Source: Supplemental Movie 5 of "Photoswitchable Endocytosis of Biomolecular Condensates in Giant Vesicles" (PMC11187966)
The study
The authors work in a cell-free system. They make giant unilamellar vesicles from equal parts of POPC and azo-PC, a lipid that changes shape with light (trans to cis in UV, back to trans in blue), put them in contact with droplets (condensates) of the soybean protein glycinin in 150 mM NaCl, and test what light does to the contact between membrane and droplet.

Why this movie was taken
It is an additional single-pair example, one vesicle with a condensate, exposed to UV and then blue light. Green is the membrane (0.1 mol% Atto-647N-DOPE); magenta is the condensate (dye Sulforhodamine B). It is a single-panel confocal cross-section, so only one plane is seen. The label at upper right gives the light in use: UV is a 365 nm LED, blue is 458 and 476 nm lasers. The printed clock, apparently min:s, runs from 00:00 to 00:12 over 11 frames. Scale bar 5 µm.

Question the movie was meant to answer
Do the position of the condensate relative to the membrane, and the vesicle's shape, differ between UV and blue light, and if so how quickly do they change?

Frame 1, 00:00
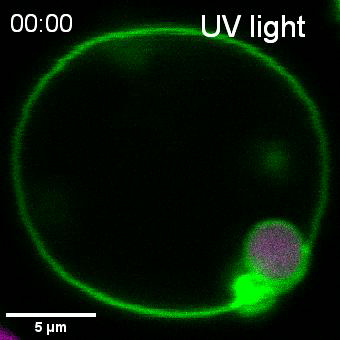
The system is a minimal model of membrane wetting: a giant vesicle of POPC and azo-PC touching a liquid droplet of glycinin, with no cytoskeleton or coat proteins to do work. Adhesion between protein and lipid favours a larger contact area. Membrane tension, bending cost and the lipid area available oppose or limit wrapping. In azo-PC bilayers generally, UV drives the azobenzene tail to its kinked cis form, so each lipid occupies more area and the vesicle gains slack; blue light restores the straighter trans form and takes that area back. The experiment asks whether this switch moves the droplet across the membrane contour, and how fast.

Under UV, the membrane has apparently engulfed the condensate. The droplet, about 3 µm wide, lies within the outline of the roughly 17 µm vesicle, and Atto-labelled membrane surrounds it, including on the side facing the lumen. The intense lipid signal beside it is probably excess membrane folded or bunched near the contact, and the fainter lumenal patches may be out-of-focus membrane. The vesicle is otherwise smoothly rounded, so much of any spare area could be stored in the wrapping and this cluster. One plane cannot show whether a neck still opens to the outside.

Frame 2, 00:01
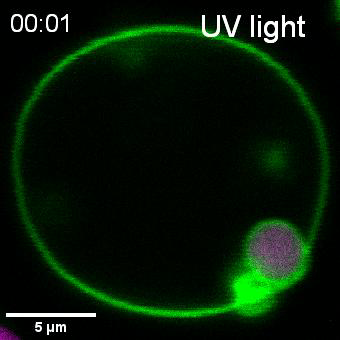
The wrapped state holds under UV: the condensate keeps its size and its place inside the vesicle outline, and labelled membrane still surrounds it in this plane. The lipid-rich cluster beside it also persists, so over this second there is no sign of further engulfment or release. Adhesion and the membrane's resistance are probably close to balance, with UV maintaining a cis-rich azo-PC population. That balance could be an equilibrium or a state held in place by a narrow neck.

The free membrane opposite the droplet shifts only slightly, as a faint irregularity in its contour smooths out. Thermal undulation of a membrane with a little slack could do this, but two frames cannot separate it from scan distortion or slight vesicle motion. The overall vesicle shape is unchanged, making this a useful baseline for the blue-light switch.

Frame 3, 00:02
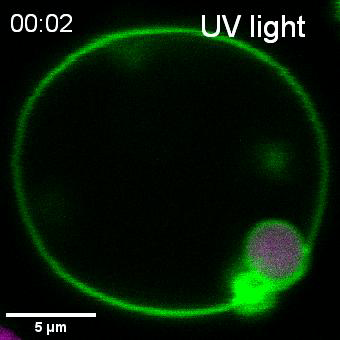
The condensate stays wrapped under UV: it keeps its size and its place just inside the vesicle outline, with Atto-labelled membrane still around its lumen-facing side and continuing round its outer side in this plane. Over these two seconds the contact shows neither further engulfment nor release, which fits a balanced or neck-trapped state better than a transition in progress.

The free membrane is nearly as quiet in this interval. One stretch of the shoulder opposite the condensate moves inward by less than 0.1 µm, in the same direction as the change a second earlier, so this is not yet clear back-and-forth bending. A cis-rich bilayer with some spare area would be expected to undulate, but displacements this small are also within reach of slight vesicle motion or line-by-line scanning.

The lipid-rich cluster keeps a small dimmer pocket within it, more suggestive of folded membrane or tiny vesicles than a solid lipid lump.

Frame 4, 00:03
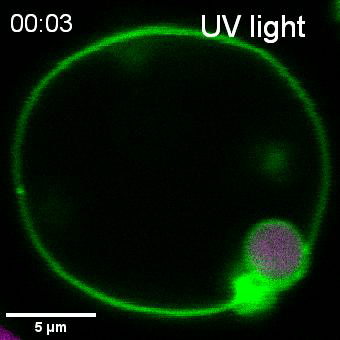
The condensate stays put and wrapped, so UV is still holding a steady contact with no sign of further engulfment or release. Atto-labelled membrane continues to line the droplet's lumen-facing side, and the lipid-rich cluster keeps its place beside it.

Away from the contact, the cis-rich membrane becomes slightly more uneven: the shoulder opposite the droplet dips inward by about 0.1 µm while the stretches on either side hardly move. A local dent of this kind fits thermal undulation of a low-tension bilayer better than steady swelling or shrinkage, although scan distortion remains possible at this size.

A small lipid-bright spot now sits on the membrane on the far side of the vesicle from the droplet. It could be a tiny bud, a fold or an attached lipid particle that moved into the plane; one frame cannot say that UV created it.

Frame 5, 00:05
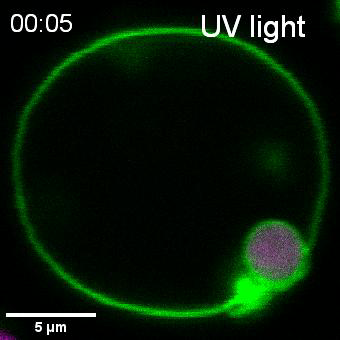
The condensate remains wrapped under UV, with its size and position just inside the vesicle outline essentially unchanged and Atto-labelled membrane still lining its lumen-facing side. Five seconds without net engulfment or release strengthens the case for a held state, whether equilibrium or neck-trapped, and makes a firm baseline for blue light.

The lipid-rich cluster beside the droplet is what rearranges. It looks more compact, its dim pocket is less distinct, and a fainter flap now splays from its outer side along the vesicle membrane. Loosely folded bilayer or small tubes shifting in and out of the plane would probably do this, whereas a solid lipid aggregate should hold its shape. One section cannot tell whether the cluster is exchanging area with the vesicle.

The free membrane keeps undulating slightly, by about 0.1 µm. The far-side lipid spot persists but is dimmer and more smeared, and it lies roughly 0.7 µm along the contour from where it was. It is probably a small bud or attached particle moving along the fluid bilayer and partly out of the plane.

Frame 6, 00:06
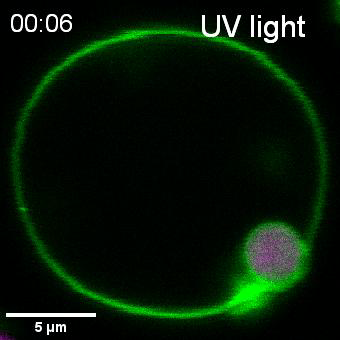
The UV-exposed membrane still holds the glycinin condensate in its wrapped position, but the section through that contact begins to change. The Atto-labelled lining on the lumen side loses some of its crispness and spreads inward over the droplet, the lumenal patch nearest the droplet fades by nearly half, and the lipid-rich cluster shrinks in section by about a fifth. All three changing together probably means the droplet and its membrane are shifting relative to the image plane, so that the plane begins to leave the droplet's equator, rather than that the wrapping itself is being remodelled.

The cluster also changes shape, from a compact lump to a streak stretched along the vesicle contour. Loosely folded or tubular bilayer could slide this way, but a different slice through an unchanged cluster could look similar.

On the shoulder above the droplet, the free membrane flattens inward by about 0.15 µm, which fits gentle undulation of a bilayer with spare area or the same shift of plane. The far-side lipid spot is sharper again, about 0.35 µm further along the contour, as expected of a lasting bud or particle that wanders on the membrane.

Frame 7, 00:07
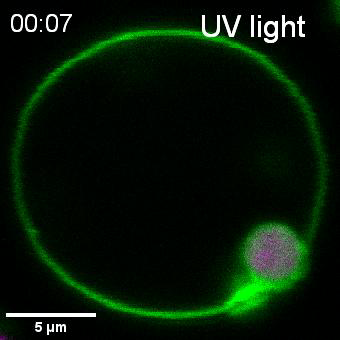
The cis-rich membrane keeps the glycinin condensate inside the vesicle outline under UV, with no sign of release, so the balanced or neck-trapped readings both stand. The appearance of the wrap keeps changing, however. Its lumen-side lining is now a broad haze that overlaps the droplet, the clear dye-filled area narrows slightly, from about 3.0 to 2.9 µm, and the remaining lumenal patch is almost gone. These continue the trend of a second earlier and are what a section would show as it moves from the droplet's equator toward its membrane-covered cap.

The free bilayer draws inward by 0.1-0.15 µm on both upper shoulders. Part of this is a small movement of the whole vesicle and part may be the changing plane, so it is weaker evidence for thermal undulation than a local bend would be.

The lipid-rich cluster opens into two roughly parallel strands with a dimmer gap, which favours loose folds or tubes over a solid lump. On the far side, a faint spot lies about 1.3 µm along the contour from the previous position. If it is the same object, it is probably a small bud or attached particle moving along the fluid bilayer, but one plane cannot confirm its identity.

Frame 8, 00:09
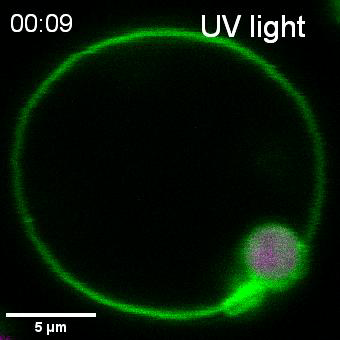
The wetting contact has not released under UV: after about 9 s the cis-rich bilayer still holds the glycinin condensate just inside the vesicle outline, its centre within about 0.2 µm of where it began. Any large shift after the blue switch should therefore stand out. The lining is less easy to judge than at the start, because it is now a diffuse band over a slightly smaller dye-filled section, about 2.9 instead of 3.1 µm. The plane has probably drifted off the droplet's equator, and the membrane-covered cap contributes to the haze.

The free membrane's small changes also accumulate. The upper shoulders now lie about 0.3-0.4 µm inside their starting positions, and the vesicle section is about 0.3 µm narrower. A slow shift of vesicle or plane would explain this, with thermal undulation adding smaller bends on top; a gradual loss of slack cannot be excluded from one section.

Beside the droplet, the two strands of the lipid-rich cluster draw closer again. The faint far-side spot is visible again, but about 0.6 µm back toward its earlier position. Reversing direction fits a bud or particle diffusing on the fluid membrane better than one carried by a steady flow, though its identity between frames is inferred.

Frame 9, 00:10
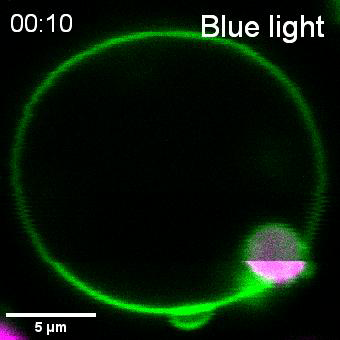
The light changes while this frame is being scanned, so the wetting contact is caught at the switch rather than after a full blue response. The dye in the condensate and the Atto-labelled free membrane both brighten abruptly at the same scan line, so these steps come from the illumination and not from protein or lipid concentrating. The jagged contour on both flanks just before that line is probably instrument vibration.

The lumen-side half, scanned before the step, keeps its wrapped position. In the blue-lit half, the labelled band that ran around the droplet's outer side under UV is missing along most of the outer edge, with a small piece remaining at one flank. Bright dye would add signal there rather than remove a band, so the wrapping has probably begun to open on its outer side within a few tenths of a second.

The membrane beside it has also rearranged. The lipid-rich cluster thins into a strand along the contour, and a rounded pocket about 2 µm wide and 0.8 µm deep protrudes outward, some 4.5 µm from the droplet. The vesicle contour runs unbroken beneath it, and its curvature is far tighter than the vesicle's, so it is a separate bud or fold rather than the vesicle wall caught twice while moving. Stored membrane may have slid along the contour and opened there, or an existing bud may have swung into the plane; blue isomerization should not create new slack.

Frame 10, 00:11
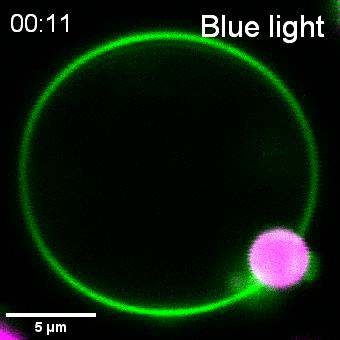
The membrane has tightened within about a second of the blue switch, and the condensate has moved from the wrapped position into the membrane contour. Its centre shifts outward by roughly 0.45 µm while the neighbouring membrane draws inward by a similar amount, so the centre now lies only about 0.3 µm inside the extrapolated contour, against about 1.1 µm at the end of UV. Atto-labelled membrane still lines the lumen-facing half, but no labelled band follows most of the outer edge, where the droplet appears exposed to the outside medium. The closed wrap has opened into partial wetting.

The vesicle narrows by about 0.8 µm across its wide axis, with little change along the other, becoming rounder. The outward pocket disappears and the lipid-rich cluster thins. Cis-to-trans return of azo-PC would do this: smaller lipids consume the slack, tension rises, and wrapping costs more than adhesion repays. The speed fits, since azo-PC vesicles without condensates respond to blue light with a time constant near 0.3 s [PMC10625111]. Water cannot leave this fast, so the vesicle probably rounds up at nearly constant volume, extending out of plane.

A labelled piece persists at one outer flank, so the excess membrane has not all been recovered. The condensate's larger apparent size comes at least partly from brighter dye.

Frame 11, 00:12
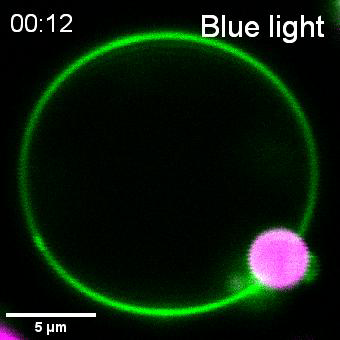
The blue-light state has already settled: the glycinin condensate keeps its place astride the membrane contour, and the vesicle outline does not measurably change. Most of the visible response was therefore complete within about a second of the switch, against some 10 s of sustained wrapping under UV. The free membrane now follows a smooth arc, and its local bends change by only about 0.01 µm from the previous frame, against 0.03-0.05 µm between frames under UV. This is expected if trans-rich azo-PC has consumed the slack and raised tension, although two frames are a short test.

The droplet probably rests at a new balance of adhesion and tension. Labelled membrane lines its lumen-facing half while most of its outer edge stays bare, so it is partly wetted rather than wrapped or released. Atto-labelled membrane remains at both flanks, so some excess lipid was not drawn back into the vesicle. The vesicle is still about 5% wider along one axis.

A small lipid-bright spot reappears on the far side, about 1.3 µm from where a spot was last seen, and is possibly the same bud or particle. The movie ends here, without testing whether UV would restore wrapping.

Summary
Glycinin adheres to the POPC/azo-PC membrane and favours a larger contact, while membrane tension and bending limit how far the membrane can wrap the droplet. In azo-PC bilayers generally, UV gives a cis-rich membrane with more area, and blue light removes that area [PMC10625111]. From 00:00 to 00:09 under UV, the roughly 3 µm condensate sat mostly within the outline of a 17 µm vesicle, and in the imaged plane Atto-labelled membrane ran all the way round it, most clearly up to 00:05. A narrow neck out of plane cannot be excluded. The free membrane fluctuated by about 0.1 µm, on top of a slow shift. From 00:05 to 00:09 the lining blurred inward and the lipid-rich cluster beside the droplet loosened, probably in part because the plane left the droplet's equator. Blue light arrived partway through the 00:10 scan, where the outer lining was already largely missing and a small pocket stood out from the contour. By 00:11 the pocket was gone, the vesicle had narrowed by about 0.8 µm and the droplet straddled its contour, lined on the lumen side and mostly bare outside. This held at 00:12. Loss of lipid area, raising tension and reducing wrapping, is the likely cause, but neither area nor tension was measured.

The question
Yes, for this vesicle. Position and shape both differ: the droplet's centre lies about 1 µm inside the extrapolated vesicle contour under UV (00:00-00:09) but only about 0.3 µm inside under blue (00:11-00:12). The droplet moves outward by about 0.45 µm and the contour moves in by a similar amount. The closed wrap opens on its outer side, so release from complete wrapping is seen in this plane, but it ends in partial wetting and not detachment. The vesicle becomes smaller in section, smoother and slightly rounder. Most of the change falls between 00:10 and 00:11, so it takes about a second or less; the frame interval prevents a finer estimate. A focus change alone would not narrow one axis by 0.8 µm, leave the other nearly unchanged and strip only the outer lining. One plane, one vesicle and one switch leave true area, repeatability and reversibility untested here. In the paper's companion movies blue light likewise moves droplets outward within a frame or two, and in one pair a second UV exposure restores partial engulfment.

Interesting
1. The lipid-rich cluster loosens into a streak by 00:06, before blue light. The droplet's lining blurs and a lumenal patch fades over the same seconds, so a shift of plane may explain much of it; real unfolding that feeds area into the vesicle or wrapping is the alternative. I am sure the section changes, but unsure that membrane moved. Fast volumetric imaging under constant UV, with a no-UV control, would test this.

2. An outward pocket about 2 µm wide appears at 00:10 and is gone by 00:11. It lies in the part scanned after blue began, and its curvature is too tight for the vesicle wall imaged twice during a jump. It could be transient budding from uneven leaflet switching, stored membrane released from the cluster, or a bud swung into the plane. The pocket is clear; its cause is a guess. Faster imaging and blue pulses on vesicles without condensates would separate these.

3. Labelled membrane remains at the droplet's outer flank at 00:12, although most of the outer edge is bare. Adhesion may retain a membrane pocket despite higher tension. Confidence is moderate, as an attached lipid fragment is possible. Bleaching the flank would show whether lipid recovers from the vesicle, and a membrane-only scan would remove dye overlap.

